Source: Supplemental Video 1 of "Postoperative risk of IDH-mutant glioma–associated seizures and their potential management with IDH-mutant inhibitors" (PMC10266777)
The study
The authors examine seizure risk in patients with diffuse gliomas, and use neuron-glia cultures, 3D human cortical spheroids and mice to ask how gliomas with or without IDH mutation affect neuronal activity, and what IDH-mutant inhibitors do.

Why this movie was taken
It is part of setting up a coculture model. Each well holds one spheroid, about 500 µm across, made from human induced pluripotent stem cells and containing cortical neurons and astrocytes. Patient-derived glioma cells (10,000 per well in the coculture experiments) are added to it. Green is GFP, which labels the glioma cells; grey is transmitted light. The line is probably TB09 (IDH1 mutant), as in the matching still figure, but the movie's caption does not say. Single panel, with a printed clock from 0.00 to 6.00 hours; 73 frames, so about 5 min apart if evenly spaced. Scale bar 500 µm.

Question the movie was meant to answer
What do the glioma cells do, if anything, in the first hours after being added to a cortical spheroid, and where are they relative to it over time?

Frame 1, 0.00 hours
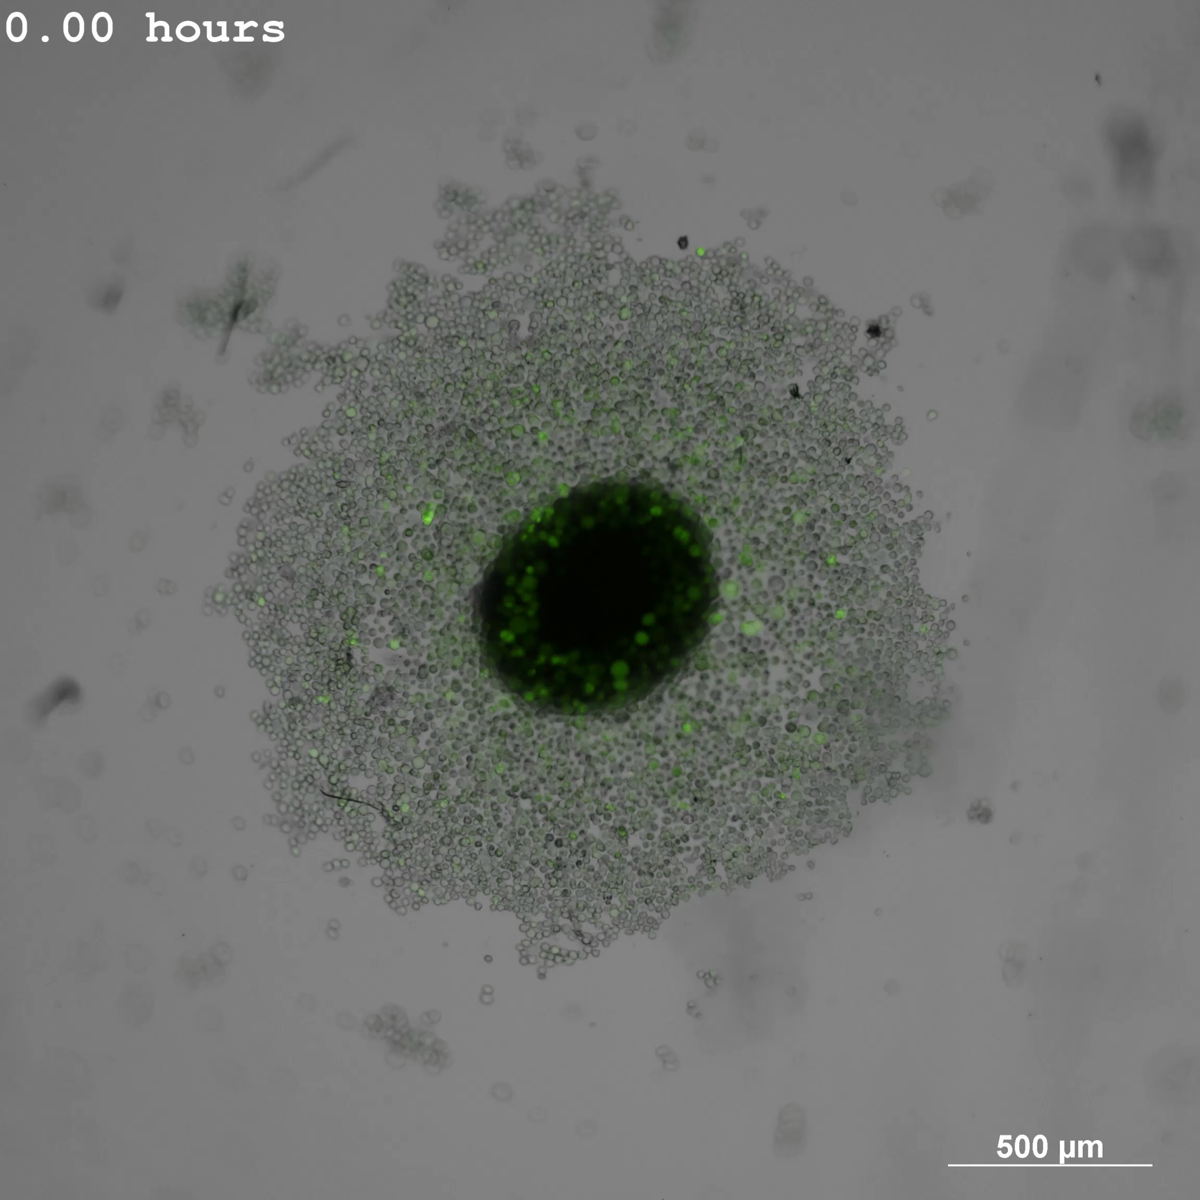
This coculture pairs a human cortical spheroid, in which neurons and astrocytes are bound together by adhesion molecules, matrix and interlaced processes, with freshly added patient-derived glioma cells. Glioma cells in general adhere to one another through cadherins and to matrix through integrins and CD44, and they can invade brain tissue by actomyosin-driven migration. The movie asks whether the added cells stay dispersed, gather with each other, or move onto the spheroid, the contact needed before tumor cells can influence neurons at close range.

At time zero the glioma cells are still essentially a dispersed suspension that has settled. Thousands of rounded cells, with no obvious processes, form a loose carpet about 1.75 mm across, with ragged edges and gaps between cells. Rounding fits recent dissociation and a surface offering little grip, probably a low-attachment well. GFP varies widely from cell to cell, so the dim cells are probably weak expressors, though unlabelled cells cannot be excluded.

The spheroid, about 640 by 540 µm, is compact and smooth-edged, its core too thick to transmit light. GFP-positive cells already overlap its rim, but this projected view cannot distinguish cells resting on it or beneath it from attached or invading ones.

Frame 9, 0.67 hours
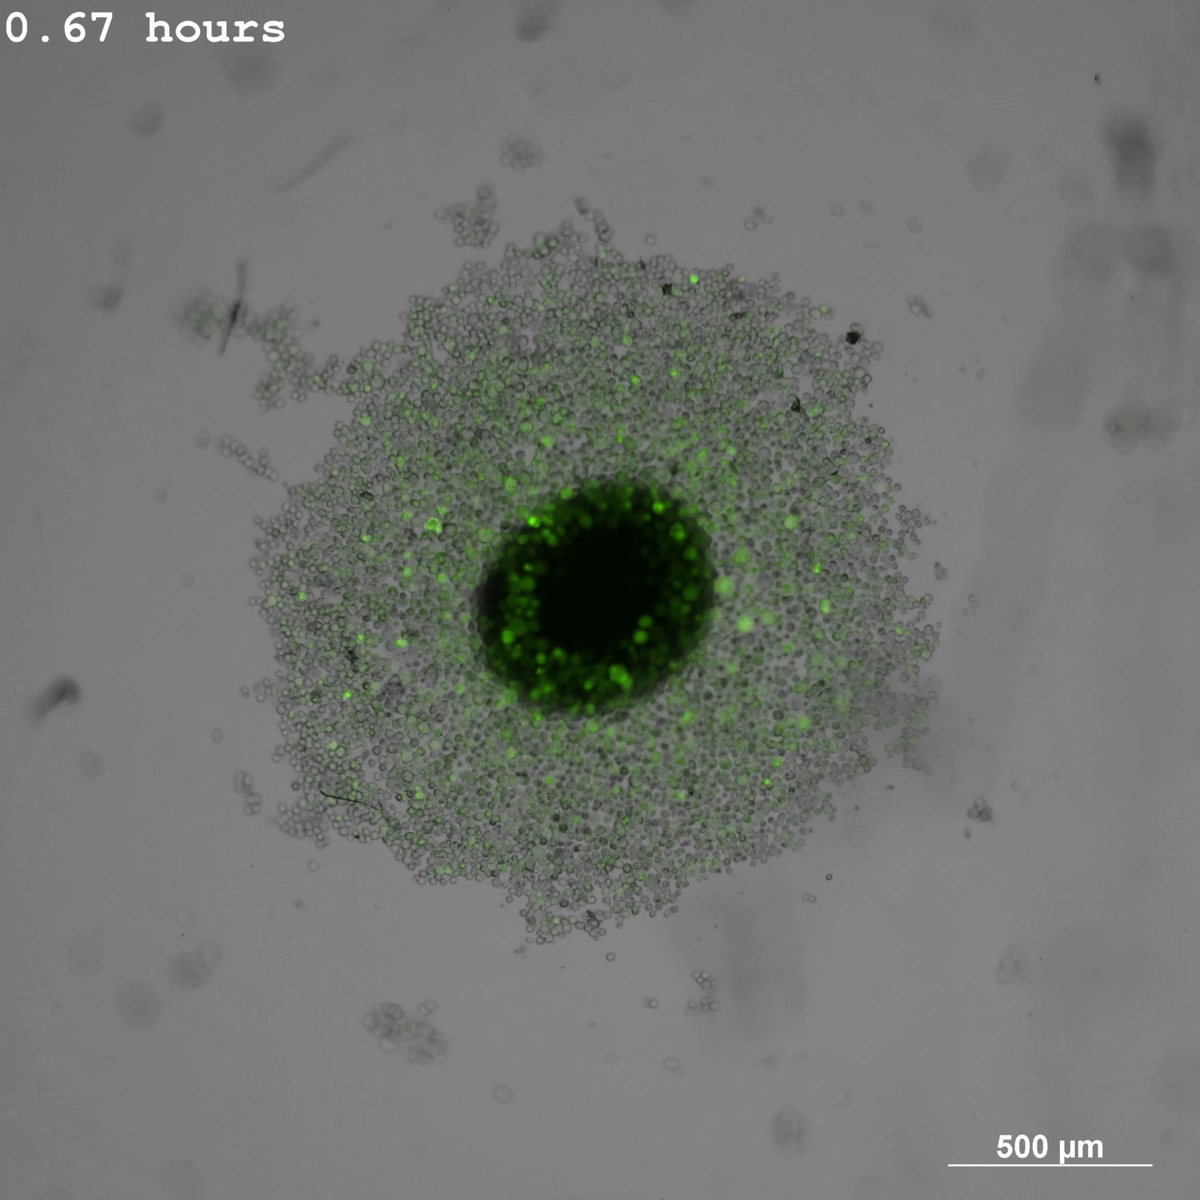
The glioma cells are drawing together into a denser, rounder sheet around the spheroid. The sheet's mean width falls from about 1.75 to 1.66 mm. Its longest lobe retracts mostly in the first 20 minutes, leaving behind a small cluster. Inward movement rises steadily with distance, from about 15 µm beside the spheroid to 60 µm at the margin, so the whole sheet shrinks roughly in proportion instead of only its edge moving.

Some marginal cells cover roughly 70 µm in 40 minutes while still round and without visible processes, which is fast for individual glioma crawling. Dark, probably inert particles at the margin travel inward too, so the movement is at least partly passive. Cells are probably sliding down a curved well floor while new adhesions, perhaps cadherin-based, and cortical actomyosin tension tighten the sheet; this interval cannot separate these causes.

The spheroid keeps its size and shape. GFP rises over its rim and across the sheet alike, and individual bright cells far from the spheroid gain about as much as those over it, roughly half again, so this is not evidence of recruitment or invasion.

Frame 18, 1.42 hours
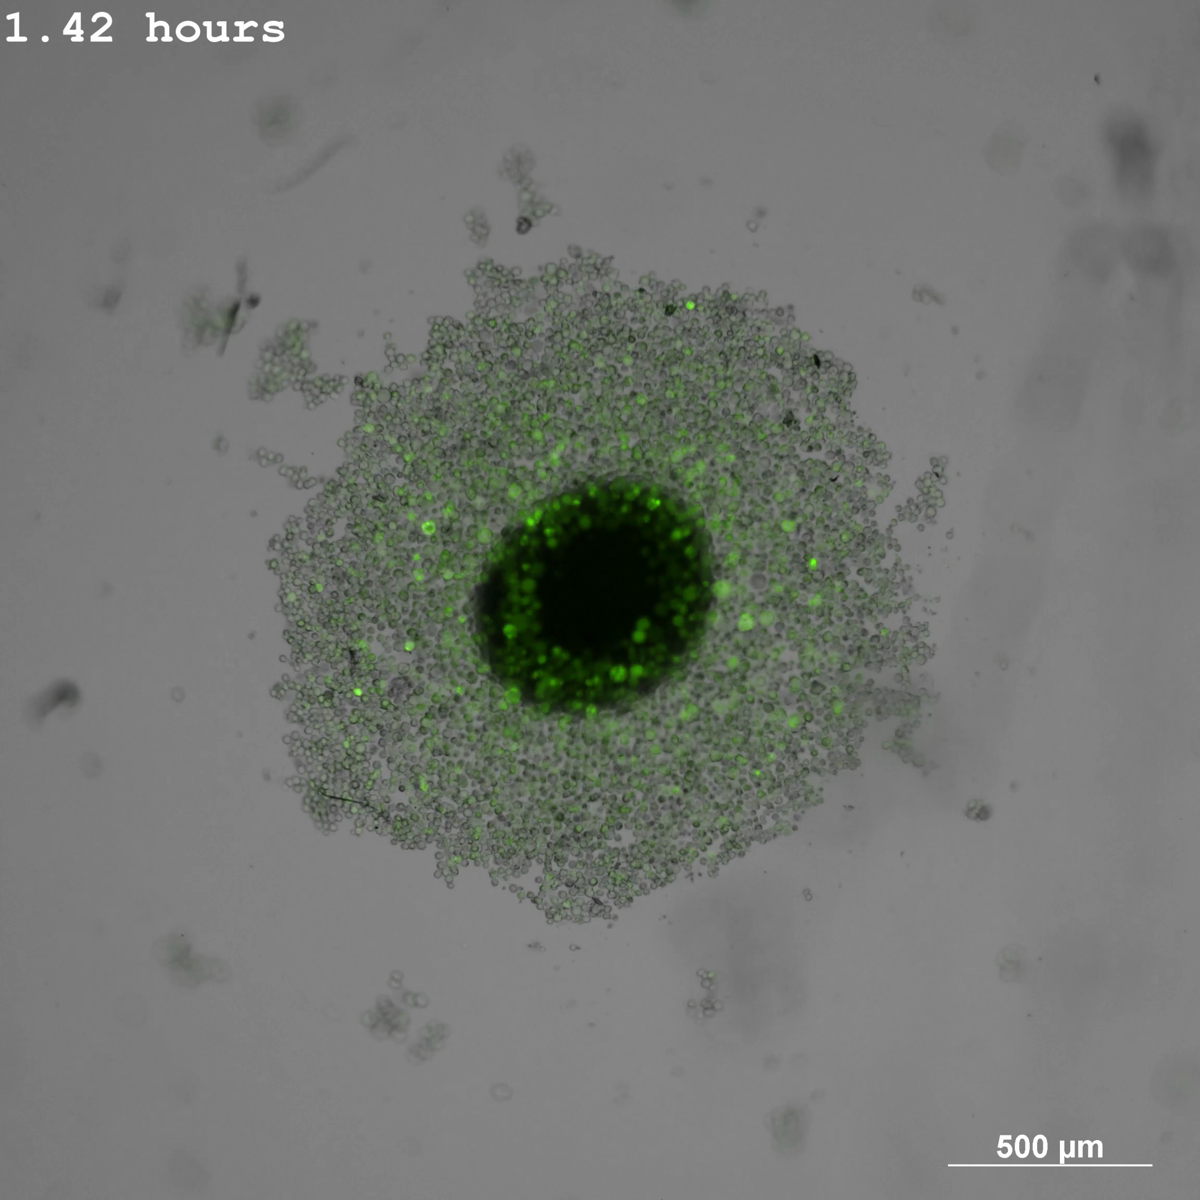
The glioma cells keep drawing inward as a connected layer rather than crawling independently, and the sheet narrows gradually from about 1.7 to 1.6 mm. A bright cell and a dark particle beside it near one margin travel inward together by about 50-60 µm, while cells close to the spheroid barely move. Neighbours therefore shift as a group and inward movement increases with distance, which fits either a tightening sheet or settling down a curved floor.

Cohesion is still incomplete: one marginal strand gathers into a compact clump and nearly loses its link to the sheet, a loose aggregate outside the sheet opens into two, and another strand, probably drifted in, now touches the edge. Cell-cell adhesions are probably forming but remain weak; the cells are still round, with no processes visible.

The spheroid is unchanged in size and outline. GFP-positive cells over its rim shift slightly, but nothing yet shows firm attachment or invasion.

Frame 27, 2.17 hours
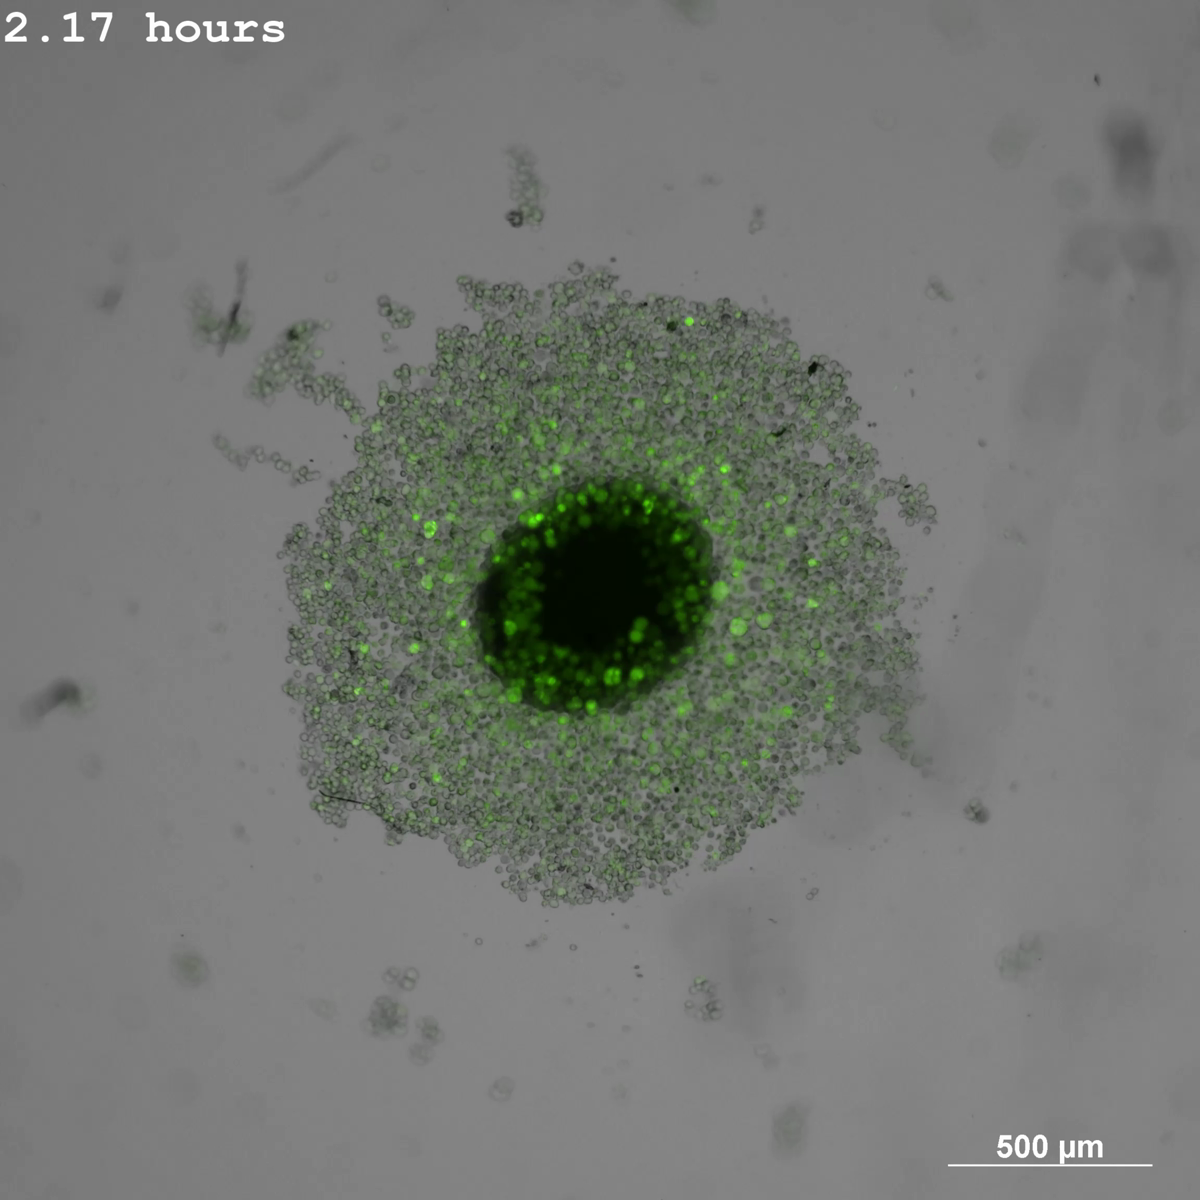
The glioma cells continue to gather as one connected layer, more slowly than before. The sheet narrows by about 55 µm, to 1.55 mm. A GFP-bright marginal cell and the dark particle beside it move inward together by about 40 µm in 45 minutes, while cells near the spheroid move about 7 to 13 µm.

Local contacts are also changing. The strand that drifted in earlier loosens its hold at one end, swings round as a coherent clump, and by about 1.9 hours is touching the edge by its opposite end. Its cells therefore hold to one another better than to the sheet. The outlying aggregate whose link had almost parted is again joined or nearly joined to the margin by a chain of cells. Small gaps and notches mark parts of the edge. Sliding alone would tend to close gaps, so neighbours are probably also pulling into clusters through new adhesions and cortical tension. A small clump reaches the outskirts within about ten minutes, probably by drifting.

The spheroid keeps its shape, and GFP-positive cells over its rim show no clear inward movement. Clustering therefore precedes any demonstrable invasion.

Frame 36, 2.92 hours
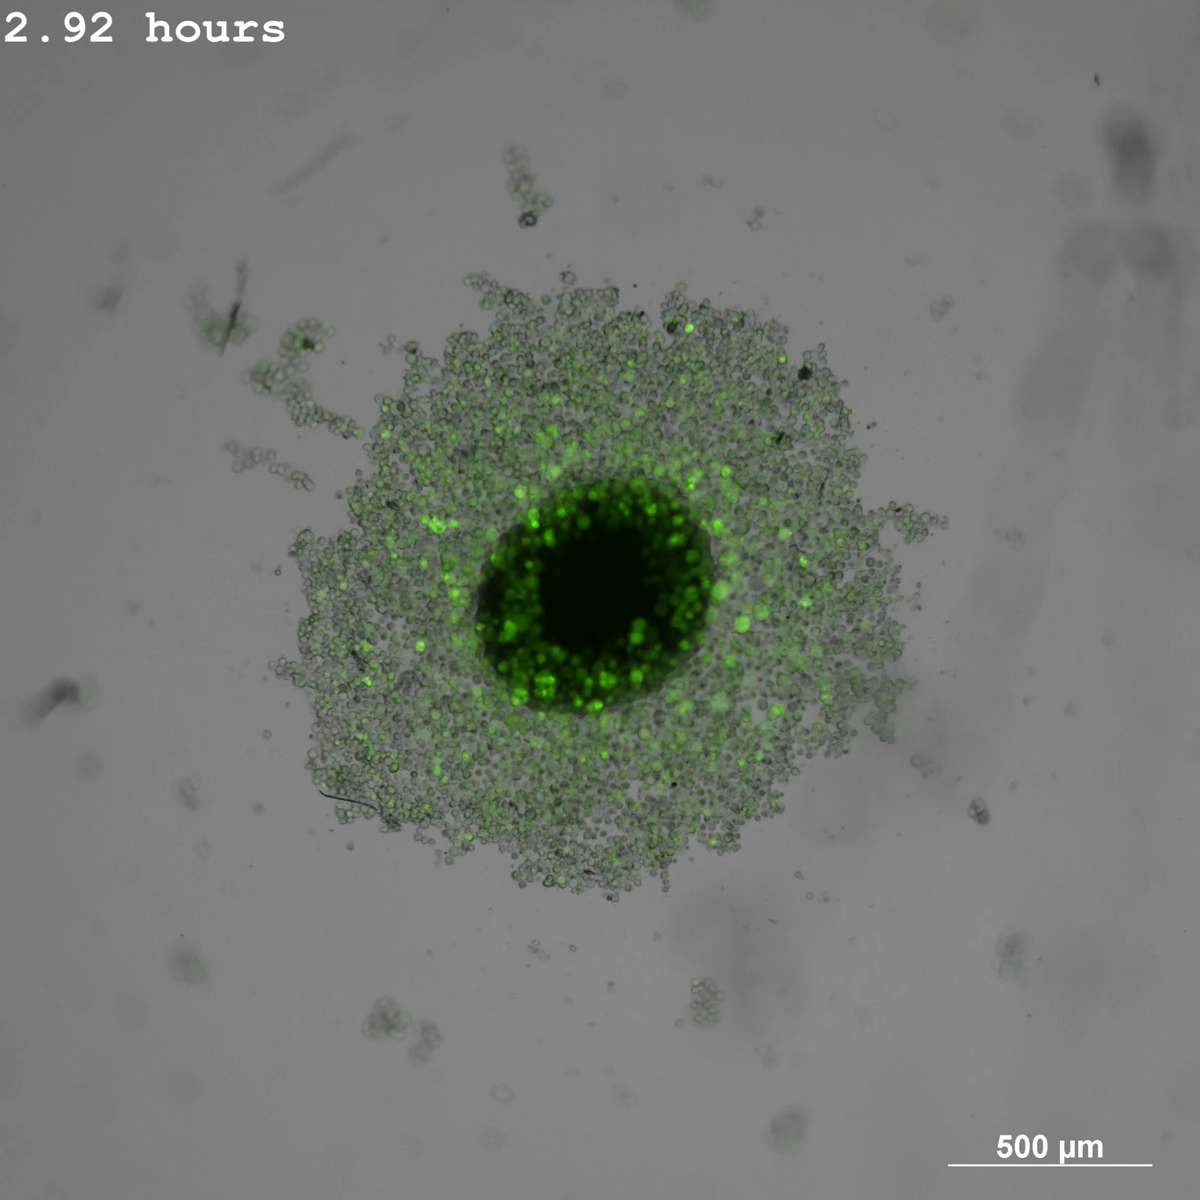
The glioma cells keep drawing together, but contraction is becoming slower and more uneven. The sheet narrows to about 1.5 mm. The bright marginal cell and dark particle followed earlier move inward only about 15-20 µm in 45 minutes, half their previous pace or less, while other marginal cells and particles move about 20-30 µm.

Neighbours are reorganizing into cohesive strands and clumps. A detached cluster travels roughly 100 µm and joins the margin, one edge clump becomes a chain extending outward, and a trailing strand loses its outer cells. The edge gains deeper notches, and gaps become more evident within the sheet. Such local opening during overall contraction supports cells pulling on one another, probably through new adhesions and cortical tension, although settling may still contribute.

The cells remain round, without clear processes. The spheroid keeps its size and outline, and GFP-positive cells over its rim rearrange only slightly, so aggregation is evident but invasion is not.

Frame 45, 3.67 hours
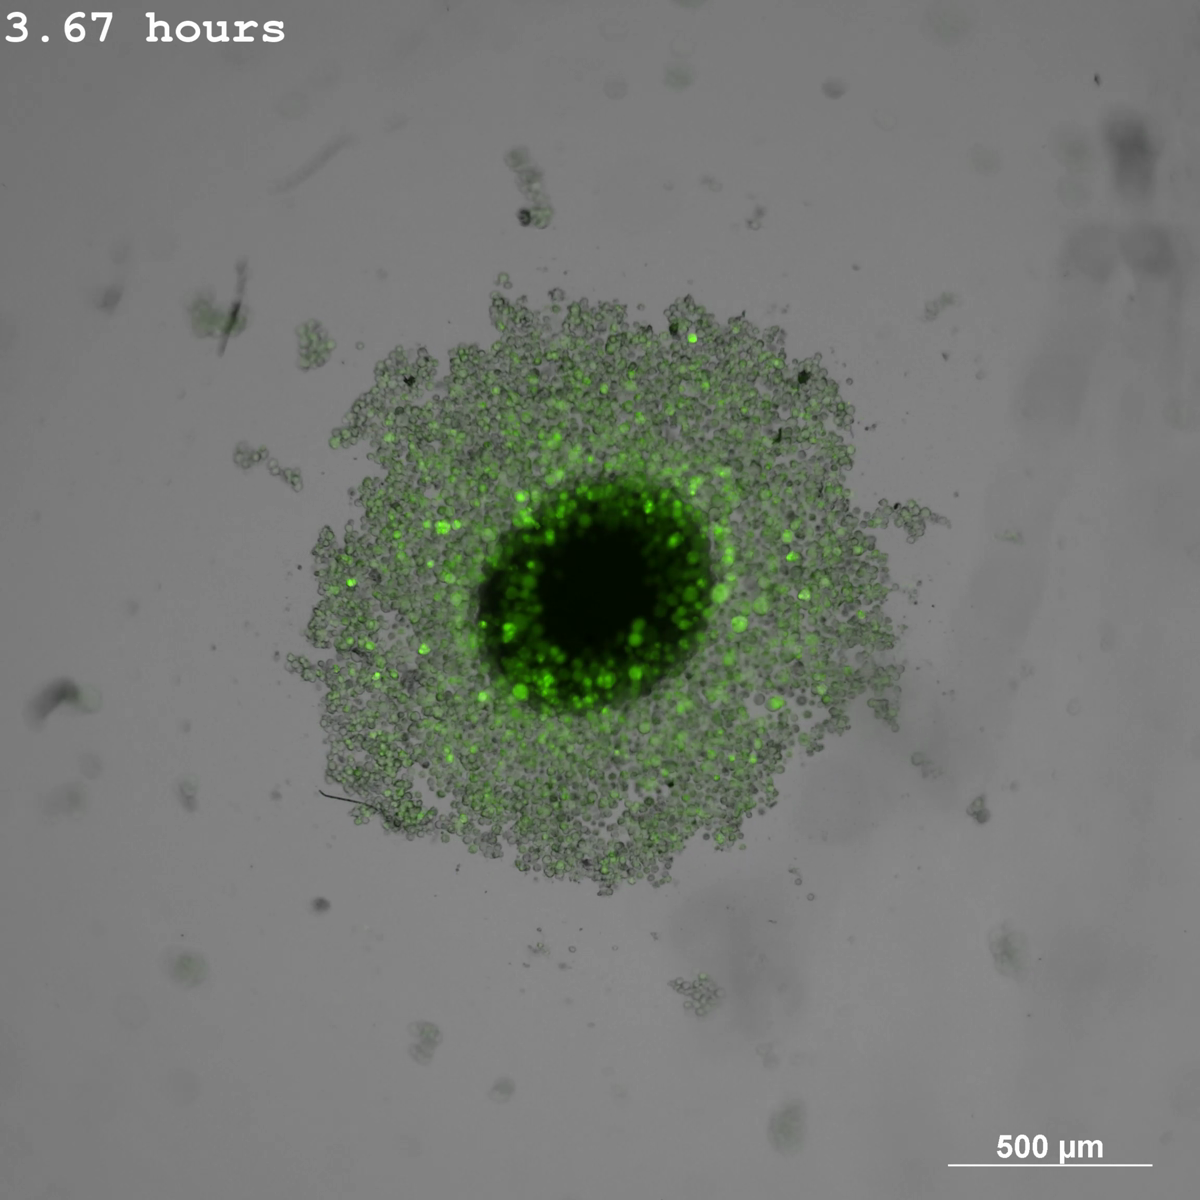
The glioma cells are still drawing together, but the overall inward movement is slow and the layer is breaking into clusters. The sheet narrows only from about 1.5 to just under 1.48 mm. Marginal cells typically move inward about 20 µm, some nearly 40, compared with about 8 µm near the spheroid. The bright cell and dark particle followed earlier no longer move together: the cell advances about 25 µm while the particle stays almost in place.

The largest event is local. A loosely connected strand splits around 3.2-3.4 hours: its outer part rounds into a separate clump, while its inner part swings onto the sheet within about ten minutes, faster than the cells could crawl. A dark particle first leaves the outer clump and crosses open medium ahead of the strand, ending about 260 µm away in the margin, so fluid drift or settling clearly contributes. Cells also withdraw from a stationary fibre at the margin, and gaps widen on both flanks below the spheroid. This fits adhesions and cortical tension pulling neighbours into clusters and tearing weak links.

The spheroid keeps its size. GFP is becoming concentrated close around it, just outside and over its edge, because the sheet keeps carrying cells up to that edge. The GFP-positive ring over the rim does not extend further toward the centre, so accumulation at the boundary is seen but invasion is not.

